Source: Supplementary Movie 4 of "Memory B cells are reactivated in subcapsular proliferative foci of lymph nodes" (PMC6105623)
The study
The authors use intravital two-photon microscopy of mouse lymph nodes, with single-cell RNA sequencing, to ask where and how memory B cells respond when antigen returns.

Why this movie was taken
It images the recall response in place. Mice received tdTomato SWHEL B cells (specific for hen egg lysozyme, HEL; red) and CFP OT2 T cells (specific for ovalbumin, OVA; cyan, labelled Tfh), were immunised with HEL-OVA, rested at least 28 days and re-immunised. The inguinal lymph node of the anaesthetised mouse was filmed on day 5 after recall. Blue is second harmonic signal (SHG) from the capsule; pink is injected anti-CD169, marking subcapsular sinus macrophages. Yellow is not explained in the caption. First half: maximum intensity projection, 504 × 465 × 31 µm. Second half: B cell tracks with computer-drawn CD169+ (pink) and germinal centre (GC, cyan) surfaces; a final still colour-codes tracks by start and end zone (SPF, the authors' label for the subcapsular zone; FM, follicular mantle; GC). Clock h:mm:ss; stacks typically every 30 s for about 30 min. Scale bar 50 µm.

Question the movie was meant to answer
Where are the responding B cells in the follicle during recall, and how do they move within and between its zones?

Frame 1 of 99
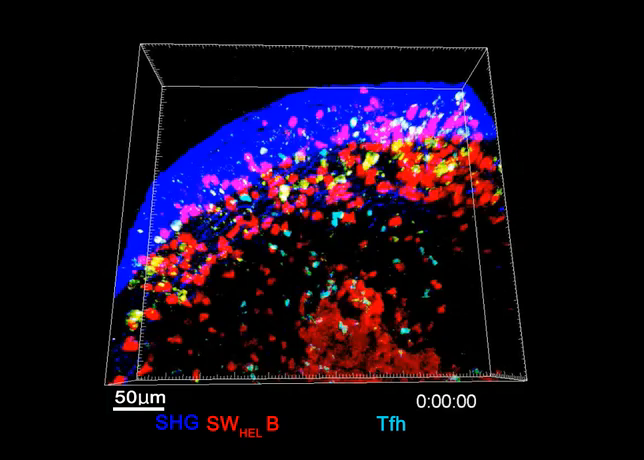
This is the outer cortex of a draining lymph node, where lymph-borne antigen first meets B cells. Beneath the collagen capsule, seen by SHG, macrophages line the subcapsular sinus; in other studies they capture antigen from lymph and relay it to B cells just below (PMC6413714). Their CD169 stain is not yet displayed: the pink cells over the capsule are most likely tdTomato+ B cells overlapping SHG. Deeper in the follicle, germinal centres select B cells for higher-affinity receptors with help from Tfh cells. Memory B cells left by the first immunisation could therefore meet returning antigen at the follicle's edge or in a germinal centre, and the movie asks where the response sits and whether cells move between these zones.

Five days after recall, HEL-specific B cells already occupy two sites. Bright tdTomato+ cells crowd into a band beneath and partly overlapping the capsule, packed most densely along one stretch, which suggests local proliferation, recruitment or retention. A second, dimmer and more compact mass lies deep in the follicle and is probably the germinal centre. Scattered B cells occupy the mantle between them, and Tfh cells are present there, in the deep mass and near the band, so T cell help is plausible at both sites. One frame cannot show movement, division or which B cells are memory-derived.

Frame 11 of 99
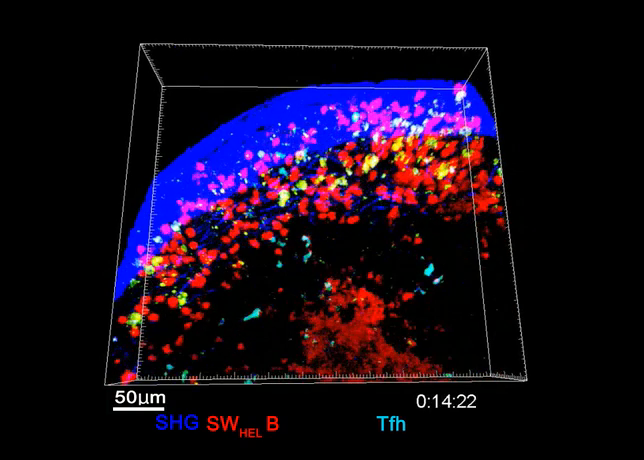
The responding B cells under the capsule are moving, yet the population stays where it was. Over 14 minutes individual tdTomato+ cells change shape and neighbours, while the subcapsular band and its densest stretch persist. Several cells with the unexplained signal keep their places, so sideways tissue drift cannot account for the reshuffling. They could be autofluorescent macrophages or, since plasma cells in a companion movie share this signal and also stay put, B cells that have become plasma cells. Local chemoattractants or antigen-bearing cells may hold the mobile B cells here while they search. Tfh cells also change position between stacks, and some stretch out in the mantle, as crawling T cells do.

The deep mass, probably the germinal centre, stays put with a shifting edge. Visible mantle B cells fall from about 34 to 20, but the mass loses about a quarter of its area and Tfh signal within it falls too, so a depth shift could explain this as well as migration; no cell can be followed securely between zones.

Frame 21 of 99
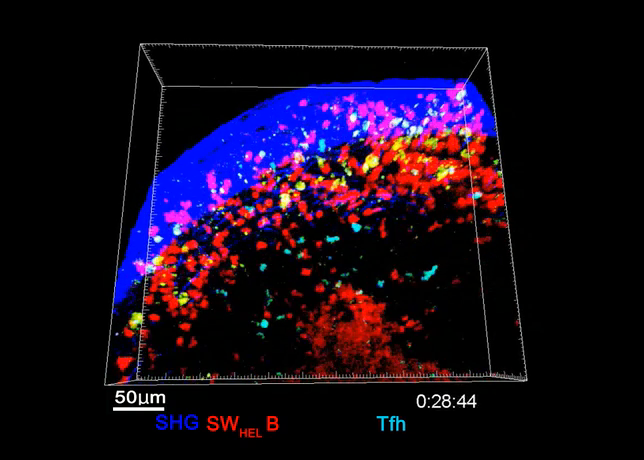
The two B cell populations still occupy separate sites after 28 minutes. The subcapsular cells keep exchanging neighbours, yet the band's inner edge holds, close to thin collagen fibres seen by SHG. The cells with the unexplained signal again stay put, so the B cells are moving through a stable tissue. Local cues probably retain them, though fibres could also guide or hinder them.

Tfh cells patrol the mantle. They turn up in new places from stack to stack, some elongated, in numbers that fluctuate without a trend. One overlaps the germinal centre at about 21–23 minutes, beside an unlabelled gap among its B cells. Tfh cells could be scanning B cells for antigen, but no lasting contact is evident.

That gap in the probable germinal centre later narrows, while its lower flank recedes. Cell rearrangement or a depth shift could explain both. Separate B cells appear beside it, but none traceably leaves.

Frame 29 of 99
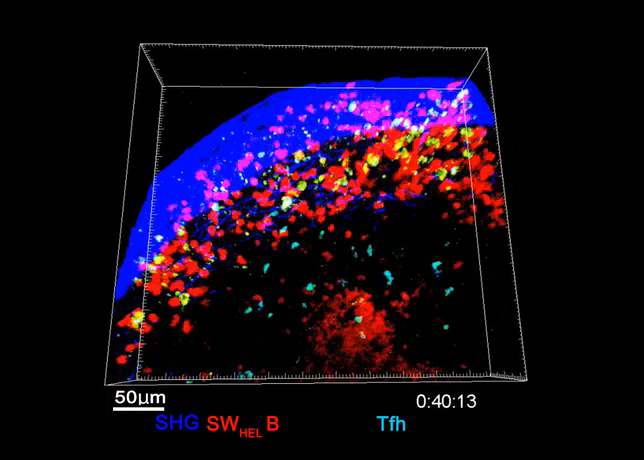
Tfh cells remain both in the mantle and at the germinal centre, keeping potential T cell help where B cells are selected. A few touch its capsule-facing tip around 32–34 minutes, and at 40 minutes two overlap the B cell mass. This is not an influx: Tfh cells have overlapped the mass since the start, more of them then than now. Others keep changing shape and place in the mantle without a clear lasting B cell contact.

The probable germinal centre becomes rounder and loses about a third of its remaining visible area as its ragged flank thins, and visible mantle B cells halve. Its core stays as bright, so general bleaching is an unlikely cause; B cells may be rearranging, leaving the imaged depth or being lost to a slow depth shift. I see no traceable stream toward the capsule.

Subcapsular B cells keep reshuffling, and unlabelled pockets open within their densest stretch, yet the band still ends near the same collagen fibres. Retention therefore seems to act on the population while individual cells remain mobile. The few B cells in the mantle give no clear sign of mass exchange between the two sites.

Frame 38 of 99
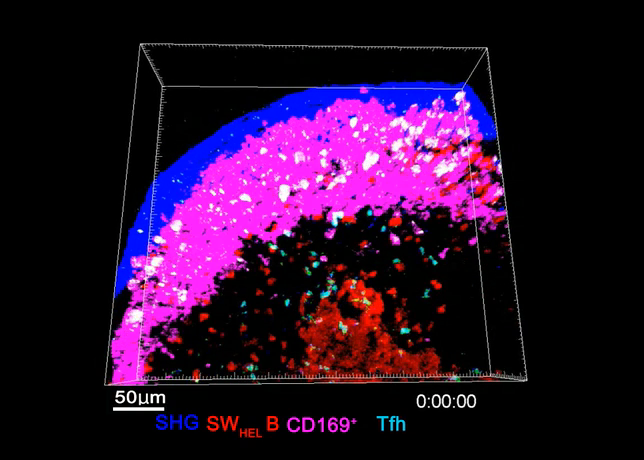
The B cell response has not changed here: the clock is back at zero, and the starting stack is shown with CD169 staining added. The larger germinal centre and fuller mantle therefore belong to the first time point, not to regrowth.

The macrophage stain now tests the anatomy. CD169 forms a nearly continuous sheet beneath the outer capsule, and its inner margin roughly follows that of the subcapsular B cell band, whereas the germinal centre and most of the mantle lack it. The B cell band thus sits in the macrophage zone, where returning antigen could be displayed. The sheet looks far thicker than a sinus lining, probably because a curved surface is projected at high display gain, so overlap does not prove contact; in a companion movie of the same response, macrophages appear as separate cells with B cells between them.

Essentially all the signal I could not identify in the subcapsular band also lies within the stain. That suits macrophages, but plasma cells among them, or autofluorescence leaking into the stain's channel, would look the same.

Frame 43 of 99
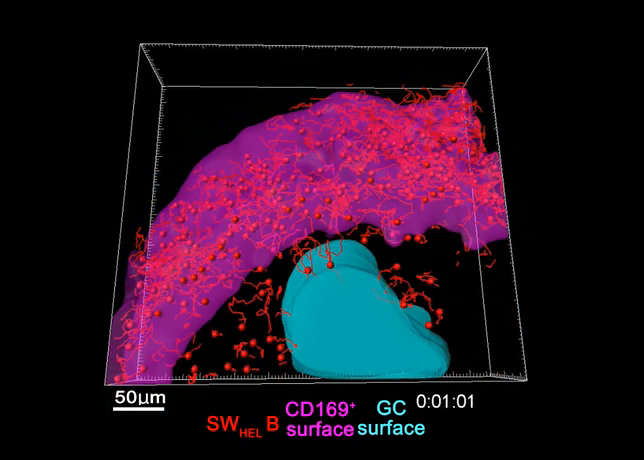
The subcapsular B cells follow winding paths that mostly turn back or run along the CD169+ zone, as expected of cells searching locally while being retained. Only a minute has passed on the clock, so these long tracks must show movement from the wider recording, not one minute's travel. Some paths cross the zone's drawn inner margin, but I cannot yet read their direction, and that margin lies about 15 µm deeper than the stain itself. A strip of outer mantle is therefore counted as macrophage zone.

Mantle B cells also wander. Where the germinal centre comes closest to the CD169+ zone, looping paths and two B cells lie at its border; cells could exchange here, though overlap in projection does not prove entry. Only a few faint paths show through the germinal centre surface, just inside its cap and flank. That does not mean its B cells are immobile: crowded B cells are hard to separate, and the surface may hide them.

That surface extends beyond the dense B cell mass to include many Tfh cells I had placed in the mantle or at its edge. This could be the Tfh-rich light zone, which in other lymph nodes usually faces the capsule.

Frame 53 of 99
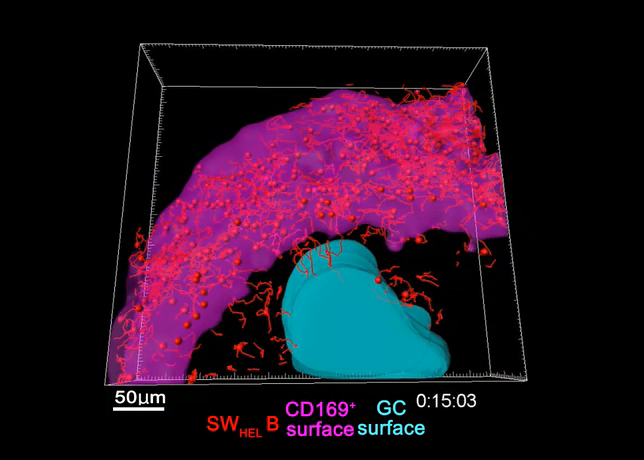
B cells move both toward and probably out of the germinal centre in small numbers, while the subcapsular population stays within the CD169+ zone. At its mantle-facing flank a B cell is visible through the drawn surface at 7–10 minutes and crawls outward at roughly 5 µm a minute; by 12 minutes a B cell stands clear at the border on that path. This looks like an exit, although another B cell had lingered at that spot and the veiled one could lie behind the surface.

Farther along the same flank, a mantle B cell moves in and has settled on the border by 12–15 minutes. On the opposite flank, a cell approaches by about 10 minutes, is still there at 13 and is gone by 15. In the gap facing the capsule, one cell draws back toward the capsule over about 8 minutes and a later one moves deeper. Chemoattractant gradients could steer such cells, but touching a drawn surface does not prove entry.

The mantle loses nearly all its marked cells on the side away from the dense subcapsular stretch, yet no stream runs to either neighbouring zone. They probably left the thin imaged volume or their tracks ended. Subcapsular cells keep changing position within a still-crowded zone, supporting local retention of mobile cells.

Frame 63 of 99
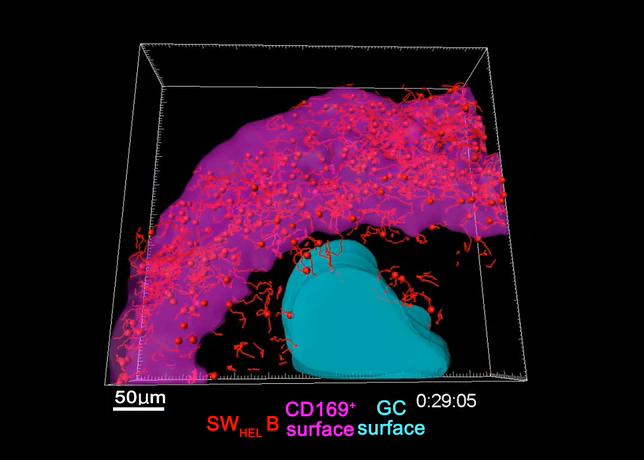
A B cell probably enters the germinal centre from the mantle. The cell that had settled on its mantle-facing flank is half veiled by the drawn surface at 16 minutes and gone by 18; passing beneath the surface or losing its track remain alternatives. Other B cells visit the border in small numbers while the crowded subcapsular population stays put, as expected if most cells are retained near the CD169+ macrophages and only a few explore between zones. On the opposite flank, one mantle B cell approaches from about 24 minutes and overlaps the edge by 27–29.

Between 26 and 29 minutes several B cells appear on the germinal centre's capsule-facing cap. Crawling B cells could cross this narrow gap in that time, but arrival from the subcapsular zone and exit from the germinal centre look alike here. A faint B cell lies under or behind the drawn surface and shifts toward the capsule, as a cell leaving the germinal centre would.

A few cells return to the depleted mantle, so its emptying was not lasting. The CD169+ surface's edge also shifts, so cells beside it could change zone without migrating.

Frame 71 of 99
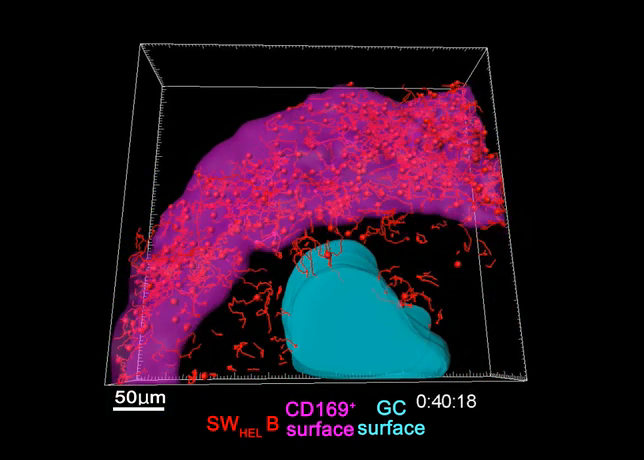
B cells cross the germinal centre's border in both directions within a few minutes. The cell that had been faint beneath the capsule-facing cap comes into clear view at 30 minutes and moves on toward the capsule by 33, a probable exit. Meanwhile a cell on the same cap at about 33 minutes is half buried in the drawn surface by 35, fully veiled a minute later and gone by 37–38, a probable entry, though it could have slipped beneath the surface. Another B cell moves deeper along the cap between 36 and 40 minutes, consistent with an attractant from the follicle's interior, but remains outside.

On the mantle-facing flank, a B cell advances from the mantle onto the germinal centre by 35–36 minutes and then disappears, so it too may have entered. On the opposite flank, the cell that overlapped the edge lies at its margin at 33 minutes and is gone by 35, which looks more like probing than entry.

The subcapsular population remains crowded. The CD169+ margin pulls back and smooths between about 37 and 38 minutes, too widely and quickly for resident macrophages to have migrated. The redrawn boundary leaves some B cells in the gap, so they need not have left their zone.

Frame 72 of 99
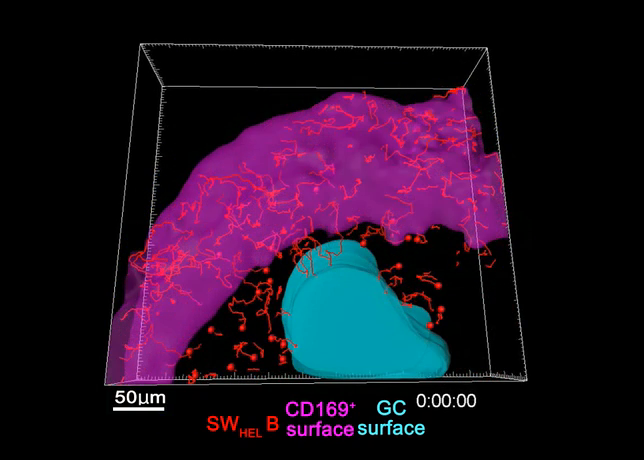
The B cell response has not collapsed under the capsule: the clock has returned to zero, and most subcapsular cells and paths have been taken out of view, although that zone was crowded near the same time in the earlier run. Thinning the tracks makes individual behaviour legible. Some B cells in the CD169+ zone leave short, knotted paths, while others make longer runs along it with sharp turns, a mixture expected of local search punctuated by relocation.

One path appears to run from the CD169+ zone across the gap onto the germinal centre's cap, where others loop along the border. A direct route between the two sites is possible, but these are paths of the same recording already seen and add no new crossing; they give no direction, and superimposed paths could mimic a continuous one. The mantle again holds its starting cells on both sides of the germinal centre.

The CD169+ margin is lobed again, so its later smoothing does not alter these paths, only which zone a border cell is assigned to.

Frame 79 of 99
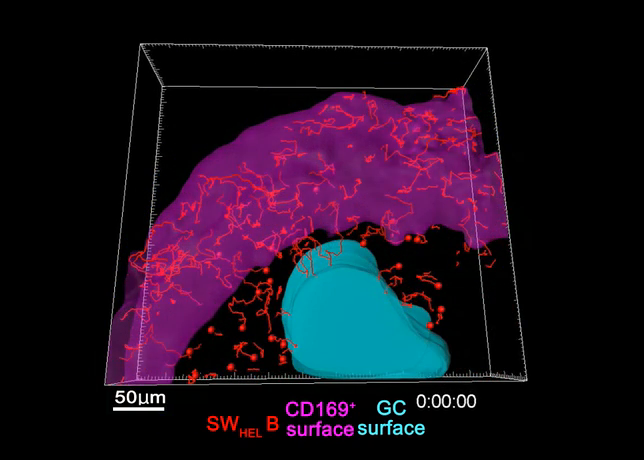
The B cells have not moved or changed: the clock stays at zero and every cell and path keeps its place while the drawn CD169+ surface is gradually made more transparent. This fading therefore says nothing about the macrophages themselves.

It does give a modest check on where the B cells are. The same knotted and longer paths show more clearly within the macrophage zone, and no crowd of hidden cells has emerged beneath it so far. That fits my view that most subcapsular cells were taken out of the display, though the surface is still too dense to exclude some being veiled.

The paths linking the CD169+ margin with the germinal centre's cap also persist, but still without direction. The germinal centre surface remains opaque, so B cells could be moving inside it unseen, and the lack of visible paths there cannot be read as confinement or immobility.

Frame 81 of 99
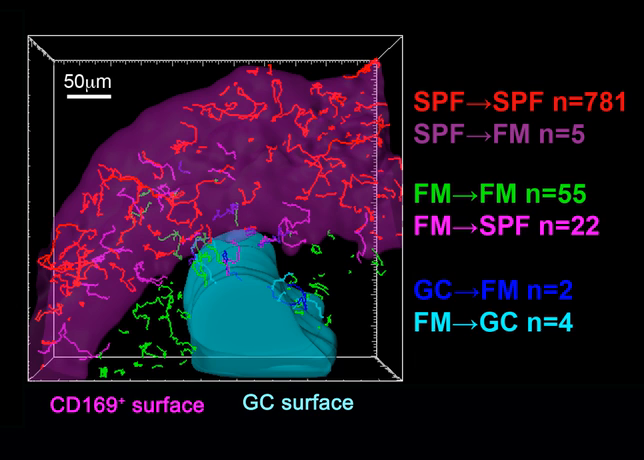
The subcapsular B cells form a largely self-contained population: sorted by start and end zone, 781 of 786 tracks beginning there also end there, and only 5 finish in the mantle. Only a fraction of the 781 are drawn, so the counts carry more weight than the picture. The mantle is leakier and biased outward, with 22 of its 81 tracks ending under the capsule against 4 ending in the germinal centre. Mobile cells are thus kept, and some perhaps recruited, near the macrophages, probably by chemoattractants; in other work, B cells lacking EBI2 sit more centrally in the follicle (PMC4209795). Yet nearly all the outward tracks are drawn over the CD169+ zone, many well inside its margin, so these cells either crossed mainly in depth or were reassigned by a boundary that includes outer mantle and moves.

Germinal centre exchange is rare: 4 tracks in and 2 out, at its cap and mantle-facing flank, where cells had seemed to enter and leave, but too few to show a net direction. No track is listed as joining the subcapsular zone to the germinal centre; the path over the cap that looked direct is coded as mantle to subcapsular.

These are tracks, not necessarily separate cells, and short or border-hugging ones could bias the counts. With no tracks listed as staying in the germinal centre, its own motility remains unmeasured.

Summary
Five days after recall, HEL-specific B cells occupy two separate sites in the lymph node: a crowded band within the CD169+ macrophage zone, where antigen could be displayed, and a deeper, compact germinal centre. From 0 to 40 minutes subcapsular B cells keep changing neighbours and shape, yet the band and its densest stretch persist, so retention acts on the population while individual cells stay mobile. Tfh cells move through the mantle and overlap the germinal centre from time zero, without clear lasting B cell contacts. The visible germinal centre shrinks by about half and mantle B cells thin out, which may be a slow depth shift.

The tracks show winding local paths under the capsule and rare crossings of the germinal centre border in both directions. Cells probably enter from the mantle-facing flank at 16 minutes and at the cap at 33–38, and probably leave at the flank at 7–12 minutes and at the cap at 26–33. The final counts show strong subcapsular confinement, a mantle that loses more tracks outward than inward, and rare germinal centre exchange. Chemoattractants probably set these zones but were not imaged.

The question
Partly answered. Location is clear: responding B cells concentrate in the subcapsular zone as well as the germinal centre (frames 1–29), and CD169 staining places the band in the macrophage zone (frame 38). Movement is mostly local (frames 43–71), with individual crossings at the germinal centre border visible in frames 47–54 and 61–69. Frame 81 counts 781 of 786 subcapsular tracks staying, 22 of 81 mantle tracks ending subcapsularly, 4 entering the germinal centre and 2 leaving it. No track directly links subcapsular zone and germinal centre.

Forty minutes in a thin volume cannot exclude slower exchange. The drawn CD169+ margin lies about 15 µm deeper than the stain and is redrawn late, and tracks break, so the counts depend on both; germinal centre motility is unmeasured. The movie does not show which cells are memory-derived, where they were activated, or whether they divide.

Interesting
Mantle tracks favour the capsule: 22 move outward, while only 5 run from the subcapsular zone into the mantle. This could mean ongoing recruitment, perhaps by EBI2, or by S1P, which guides germinal-centre-derived memory B cells toward the subcapsular sinus in other work (PMC9072412). Confidence is low to moderate, since nearly all outward tracks overlie the CD169+ zone in projection and may reflect depth or boundary placement. Photoconverting mantle cells and blocking each receptor would test it.

Subcapsular B cells look brighter and more separate than the germinal centre mass, and crowd one stretch of capsule. They could be locally expanded clones. Confidence is low: depth dims deeper cells, and no division is visible. EdU labelling and receptor sequencing of that stretch would test it.

Cells with the unexplained signal hold position among moving B cells, mainly in the subcapsular band. In a companion movie this signal marks Blimp-1+ plasma cells, which also stay put, so these may be plasma cells; their granular look also fits autofluorescent macrophages displaying antigen or clearing dead cells. Their stability is fairly sure; their identity is not. A Blimp-1 reporter with macrophage staining would separate the two.

